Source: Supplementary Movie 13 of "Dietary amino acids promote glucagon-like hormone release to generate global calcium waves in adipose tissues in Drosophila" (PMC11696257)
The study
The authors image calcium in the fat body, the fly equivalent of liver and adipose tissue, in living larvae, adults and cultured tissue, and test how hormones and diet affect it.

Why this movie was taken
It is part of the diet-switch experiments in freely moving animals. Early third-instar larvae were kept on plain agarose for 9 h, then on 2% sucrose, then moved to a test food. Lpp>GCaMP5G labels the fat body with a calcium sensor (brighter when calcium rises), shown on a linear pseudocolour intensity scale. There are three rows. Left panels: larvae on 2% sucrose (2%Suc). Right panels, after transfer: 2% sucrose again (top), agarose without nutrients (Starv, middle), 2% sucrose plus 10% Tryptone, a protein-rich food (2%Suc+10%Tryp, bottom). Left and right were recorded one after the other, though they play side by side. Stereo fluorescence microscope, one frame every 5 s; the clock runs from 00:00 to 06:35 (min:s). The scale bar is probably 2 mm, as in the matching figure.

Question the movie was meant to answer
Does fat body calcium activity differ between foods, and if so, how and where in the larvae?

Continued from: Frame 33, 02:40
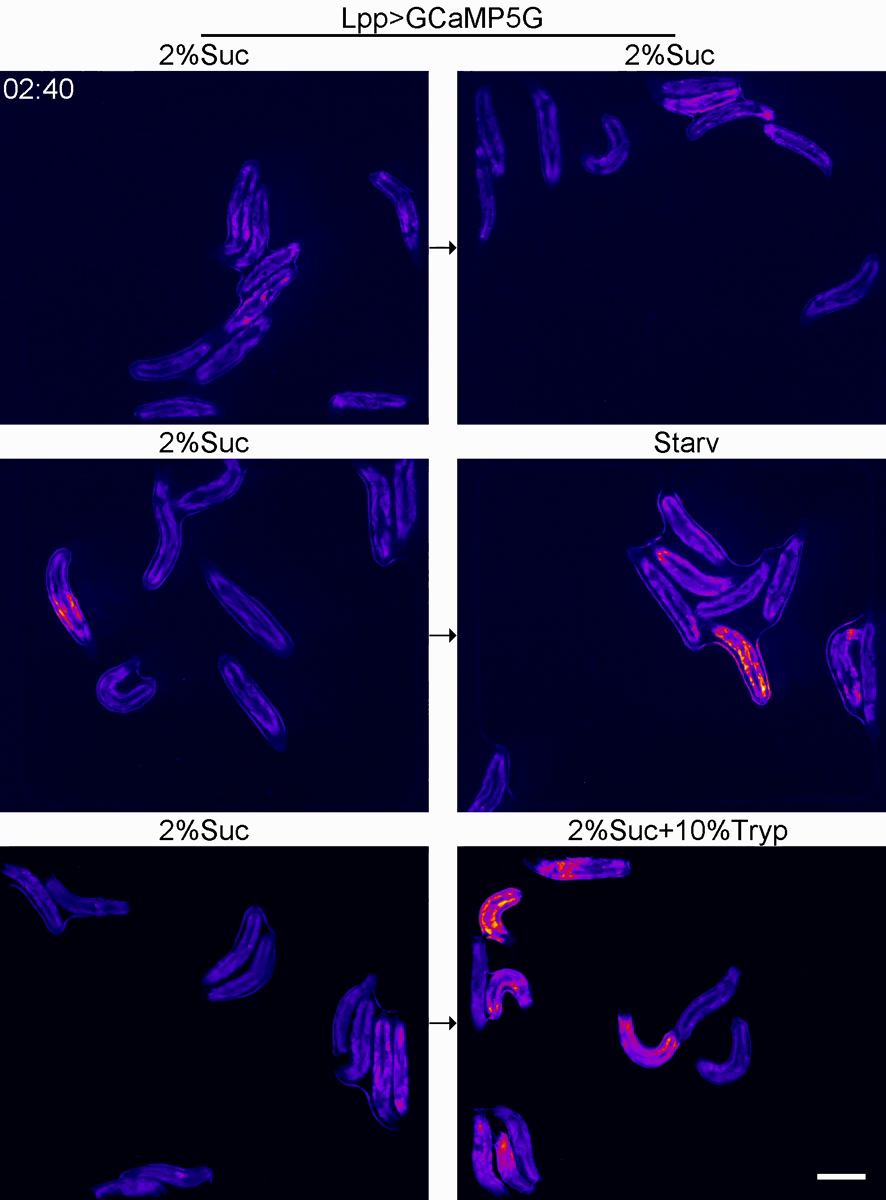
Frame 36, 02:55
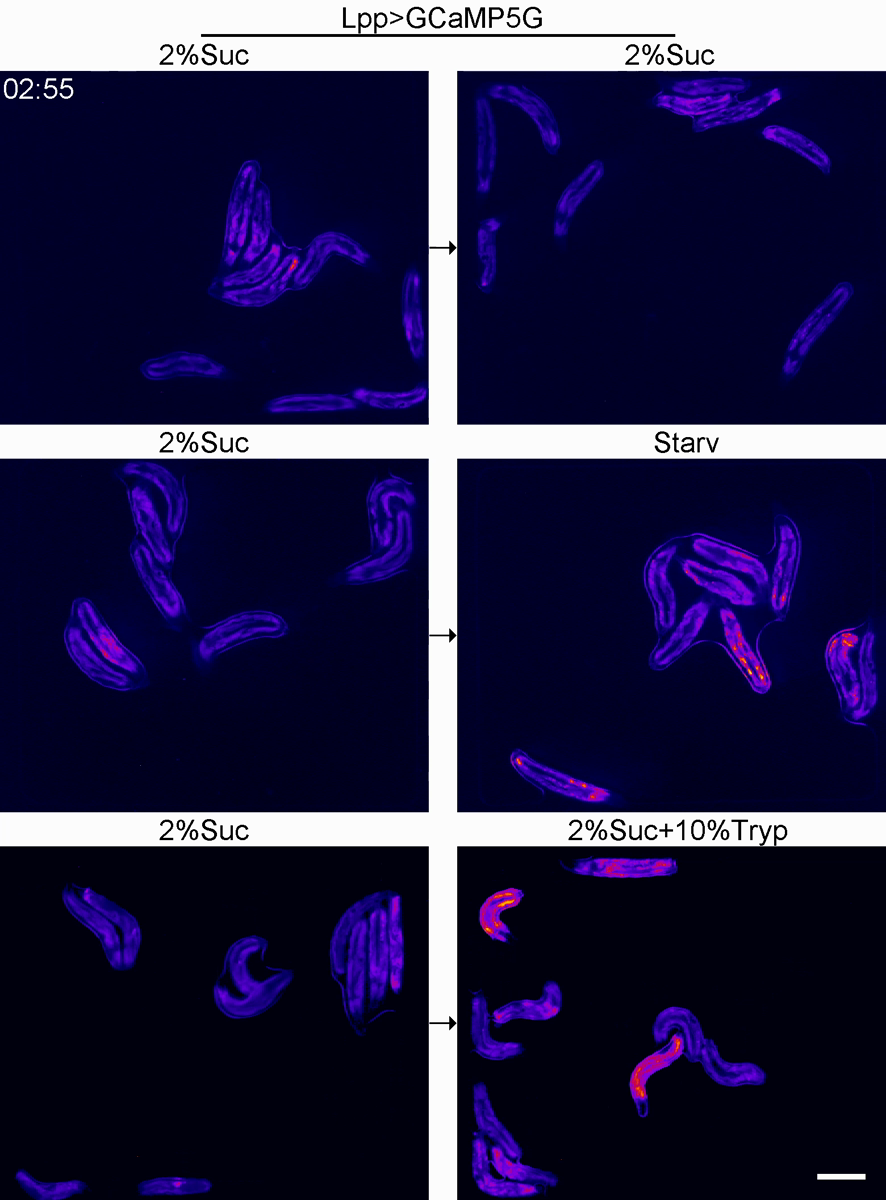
Starved fat body can activate at both ends of a larva while the middle stays quiet, which a single front relayed through gap junctions does not easily explain. In a larva crawling into view, GCaMP5G signal is intense at one end at 02:45. By 02:50 small foci appear just inward of it, and by 02:55 that end has dimmed while a separate focus lights the opposite end. Cells at both ends are probably more excitable, or are reached by a shared hemolymph cue such as AKH. Another starved larva and the wall larva gain or strengthen end foci, while the earlier body-wide response breaks down into patches.

Tryptone sustains calcium longer: the central crawler stays high along its body through straightening, and the curled wall larva declines only slightly. The upper-wall larva's activity spreads more evenly along its length, but the arched one subsides and two crawlers remain dim.

Sucrose-fed tissue mostly recovers, including the starvation group's firing "before" larva.

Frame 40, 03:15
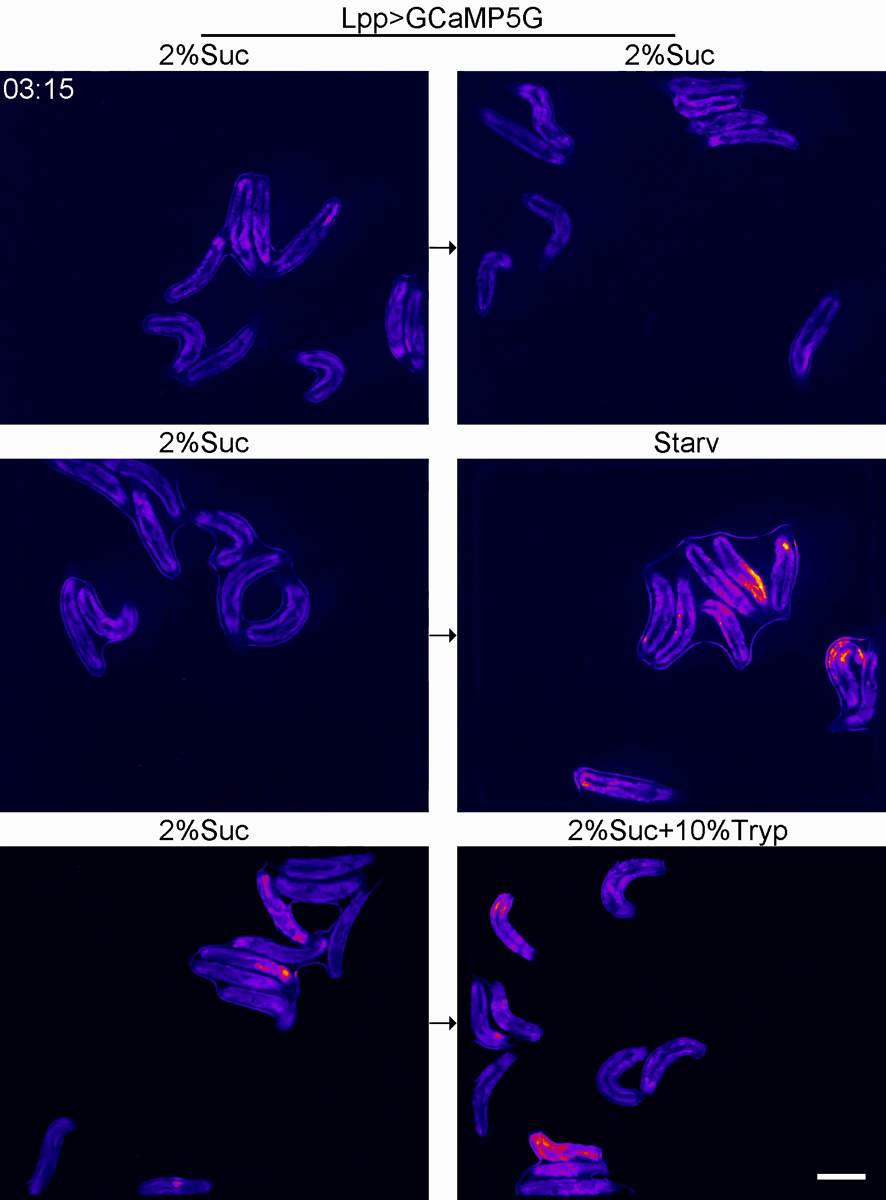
A sucrose-fed fat body can fire strongly yet fail to recruit the whole tissue. In the tryptone group's "before" panel, a dim larva develops an end focus by 03:00 that peaks around 03:05. By 03:15 it is still confined to part of that end. Coupling or hormone drive beyond the focus is probably below the threshold for spread, though a later expansion remains possible.

Starved tissue keeps changing which cells respond. The earlier body-wide responder fades to weak patches, while a neighbour in the same cluster brightens at one end from about 03:05 and holds an intense stretch of lobe by 03:15. The wall larva strengthens its foci, and the lowest animal keeps only one of its two active ends.

On tryptone, the long-active crawler stays high while moving to the lower wall, but the curled larva's activity retreats to one end as it straightens, and the upper-wall larva dims. Sustained calcium there is therefore reversible without a food change. Re-transferred sucrose larvae remain mostly quiet.

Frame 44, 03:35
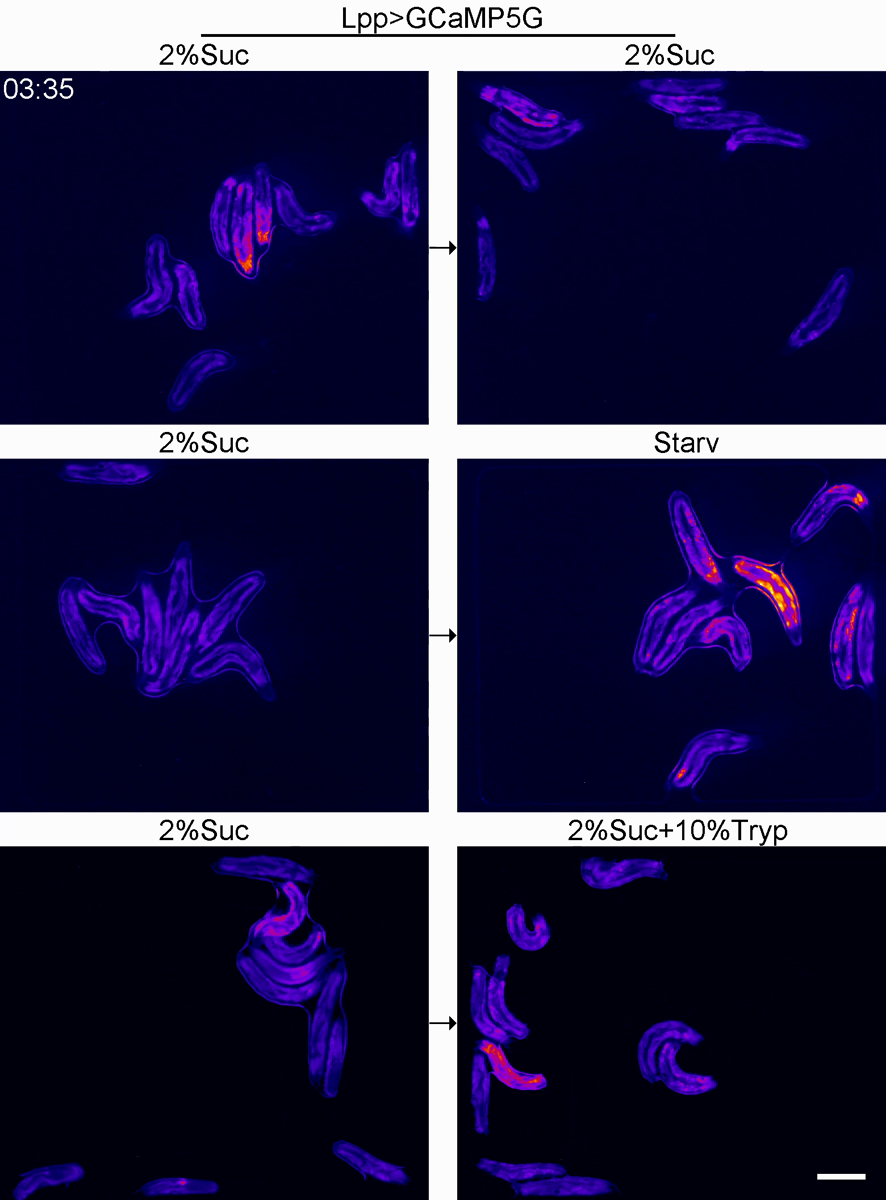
A third starved larva now recruits most of its fat body. Its intense GCaMP5G stretch sits at one end at 03:15, lengthens through 03:25, and by 03:35 runs along most of the lobes, with the middle now strongest and the starting tip fading. This continuous extension over about 20 s has the pace and form of the earlier waves on both foods, so starvation appears to change how strongly and how often tissue is recruited rather than how the front advances. The wall larva meanwhile retains only one strong stretch.

The tryptone group's sucrose-fed "before" focus shifts slightly inward and fades by 03:35 without recruiting the body, so it was an abortive event. In the top "before" panel, two touching larvae raise calcium strongly at one end by 03:30. They share neither hemolymph nor gap junctions, so this is coincidence or a common external stimulus.

On tryptone, the long-active crawler stays high along its whole body during sustained travel, while the formerly curled larva's remaining focus subsides even as it curls again, again separating calcium from posture. One re-transferred sucrose larva shows a modest rise.

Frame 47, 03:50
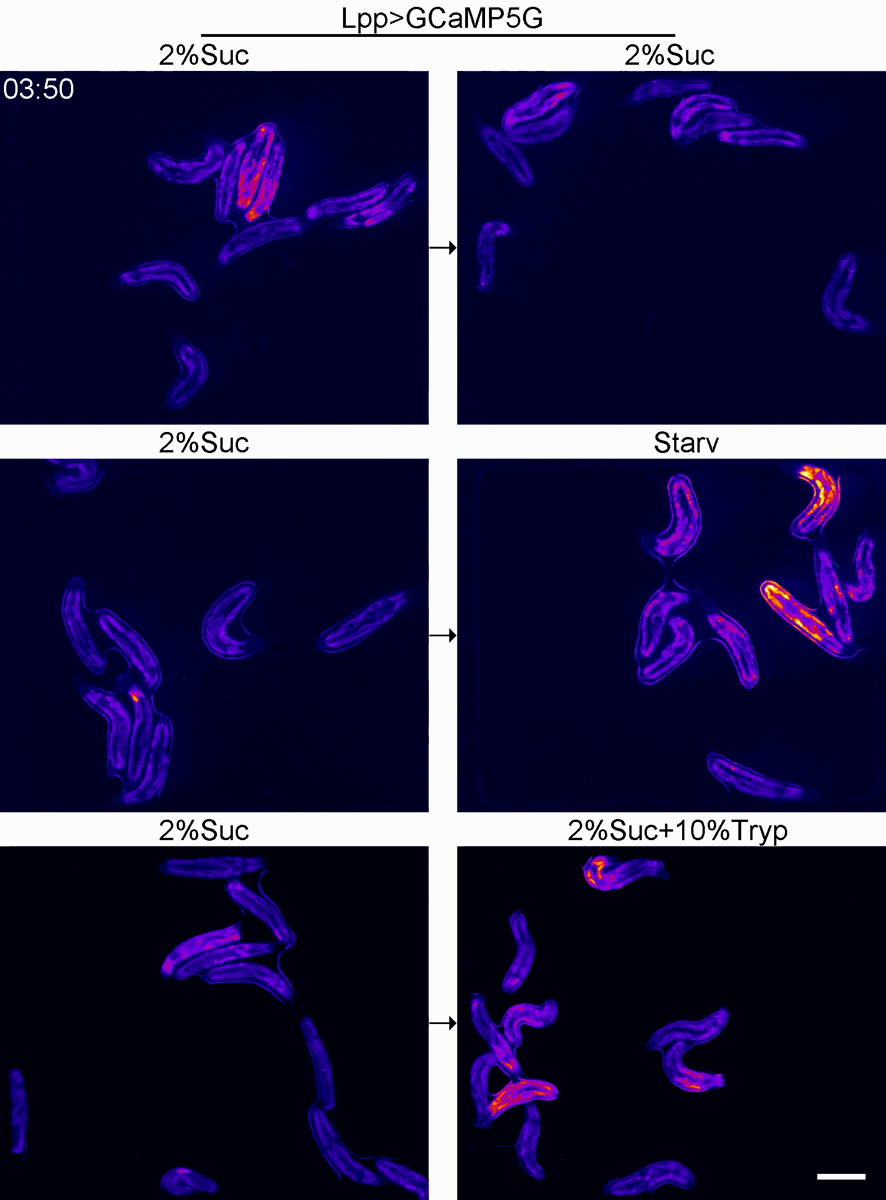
A fourth starved larva now undergoes an end-first response. In the animal at the upper arena edge, GCaMP5G is confined to one end at 03:35, intensifies there by 03:40, then extends inward to cover more than half the body by 03:50. In the preceding responder, the strongest region has moved from its starting end at 03:15, through the middle at 03:35, to the opposite end by 03:45–03:50. Its response is thus a front crossing the whole fat body in about 40 s, roughly 90 µm/s if the bar is 2 mm, with each stretch of adipocytes staying high for tens of seconds behind it.

Sucrose-fed tissue also recruits widely: in the top "before" group, the two touching larvae progress from end foci at 03:40 to signal along most of their length by 03:45–03:50. Their near-parallel timing makes a shared external stimulus, such as contact, somewhat more plausible, though coincidence remains possible.

On tryptone, the dimmed upper-wall larva refires at one end, and one of the central pair gains an end focus. The long-active crawler stays high through curling and straightening, so protein-fed tissue shows both persistent and repeated activity.

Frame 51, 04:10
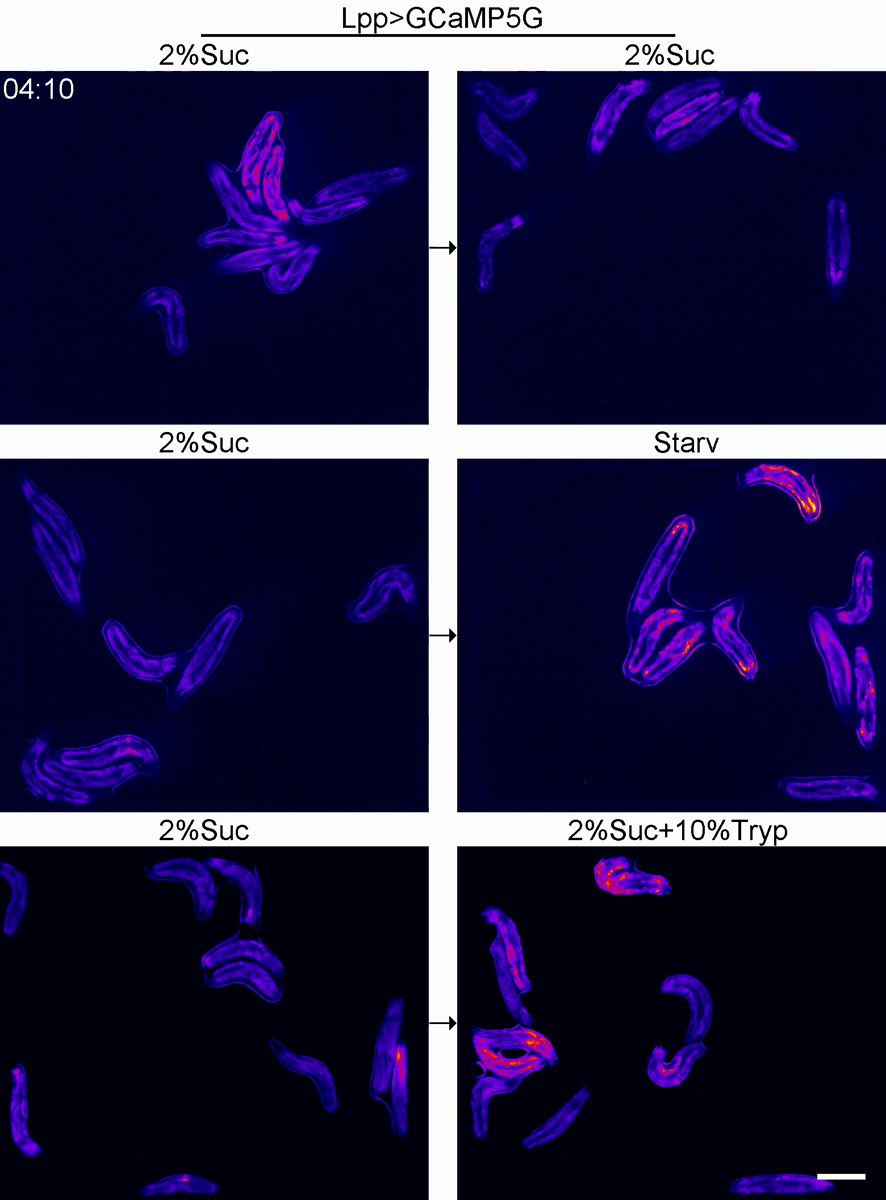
Starved adipocytes now clear calcium quickly once the wave has passed. The third body-wide responder is still intense at 03:55, keeps signal mainly at its far end at 04:00–04:05, opposite to where it began, and is near baseline by 04:10. Uptake into stores and extrusion evidently outpace any remaining release. The upper-edge larva peaks along its length around 04:00; its starting end then dims, and by 04:10 the highest GCaMP5G lies toward the other end, another crossing in about 35 s. Meanwhile, the quieter central cluster gains lobe and end foci, so nearby animals recover and activate independently.

On tryptone, recruitment continues: the upper-wall larva's end focus broadens to most of its body, though at moderate levels. In the side cluster, the long-active animal stays high while its neighbour rises and a third recruits a lengthwise stretch of lobe.

Sucrose responses are smaller. The touching "before" pair declines gradually, and the starvation group's focus fades while the larva lying against it gains a weak patch near one end. A tryptone-group "before" larva fires locally from 04:05. Re-transferred larvae show only modest rises.

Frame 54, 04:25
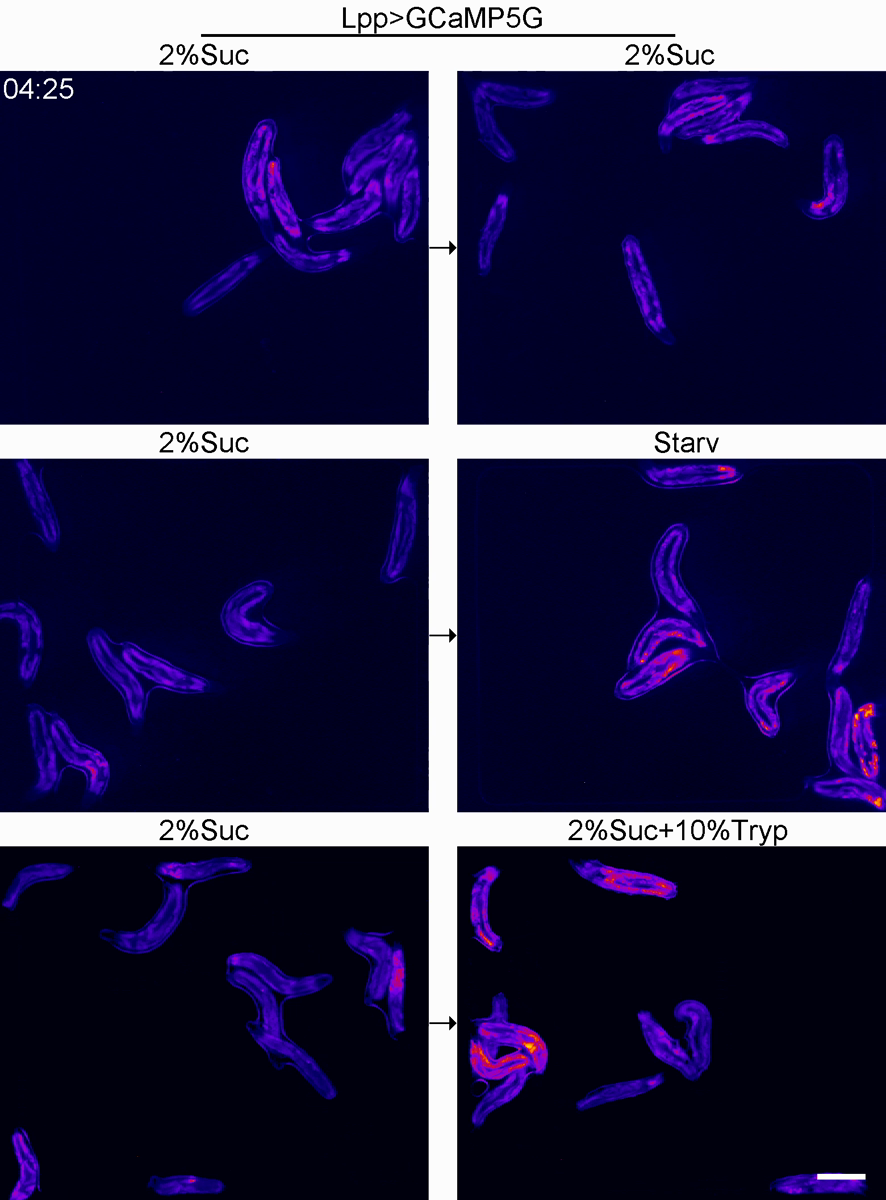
Starved fat body is being re-recruited in one animal while it recovers in another. In the side cluster, a larva with scattered foci at both ends gains GCaMP5G signal along one lobe by 04:15–04:20, and by 04:25 has intense patches along much of its body. Growth from several foci suggests dispersed groups of adipocytes respond to a shared drive, perhaps AKH, with local relay filling some gaps. The upper-edge larva instead keeps only a small focus at the end its wave reached last, and the lowest animal gains a new focus by 04:25.

On tryptone, the upper-wall larva straightens yet keeps calcium raised, so curling did not create that response. The end that fired first has now dimmed while the rest stays raised, so protein-fed tissue also carries a front along the body, more slowly than in the starved larvae. The side-cluster pair stays high, with one animal intensifying locally, whereas the central pair's focus subsides.

Sucrose-fed tissue responds locally: a re-transferred larva develops an end focus at 04:15 that enlarges by 04:25. The tryptone group's "before" focus broadens modestly while weakening, without recruiting the whole body.

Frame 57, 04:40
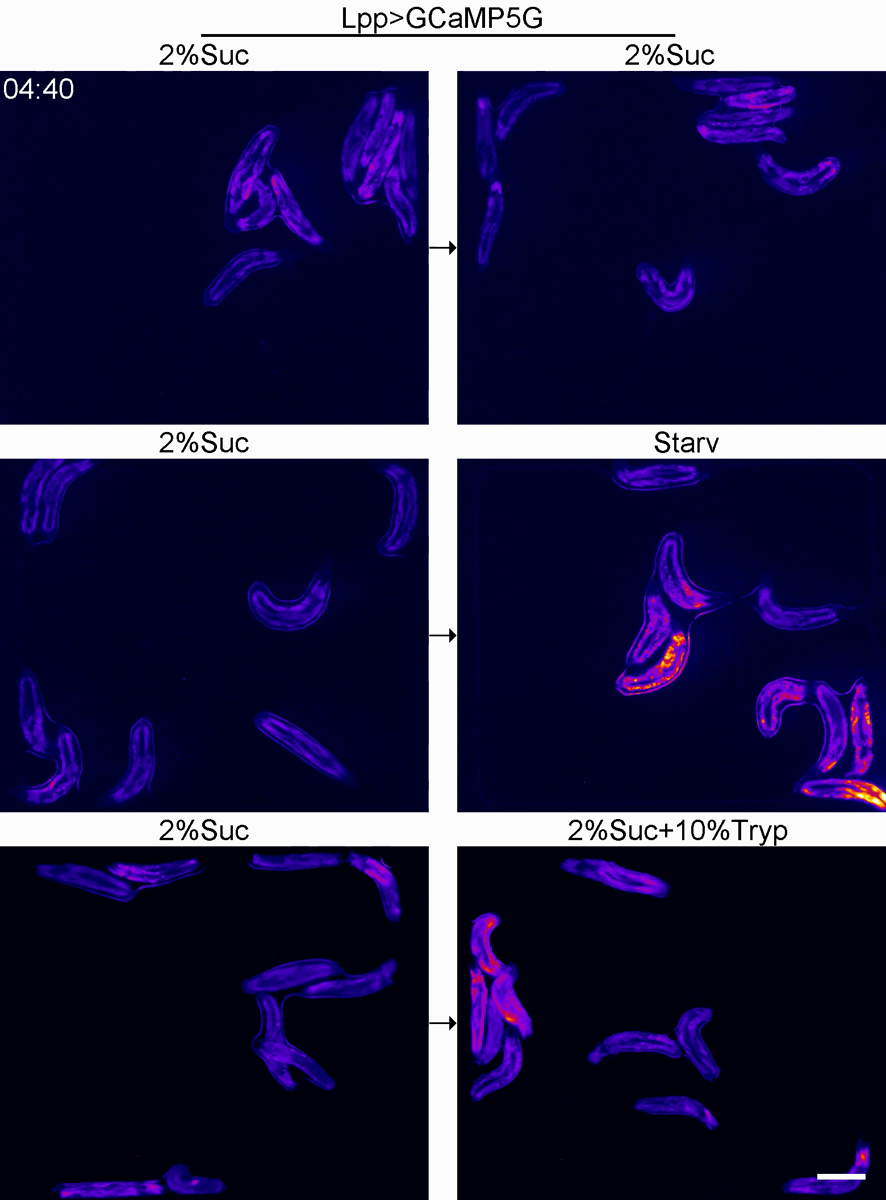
Two starved fat bodies now recruit more adipocytes while a third clears its calcium. In the central cluster, the lower larva's GCaMP5G signal intensifies at one end by 04:30–04:35, then by 04:40 it lines much of one lobe, with further foci along the body. It barely moves, so this is probably calcium release spreading to more cells rather than tissue shifting into view. The lowest animal's end focus becomes an intense stretch over roughly half its visible length, although part of it lay near the field edge. The side-cluster responder falls to patches by 04:40 and the upper-edge focus disappears, so starved tissue still alternates between firing and recovery.

On tryptone, the side cluster stays raised along most of its length, with small hot spots, consistent with prolonged drive. The upper-wall larva declines strongly by 04:40 as its front runs out at the far half, and a corner larva gains an end focus.

The re-transferred sucrose focus fades at its origin by 04:35, but weak signal passes along the body and a small focus lights the opposite end by 04:40. A low-amplitude wave can therefore cross sucrose-fed tissue. The tryptone group's "before" focus weakens.

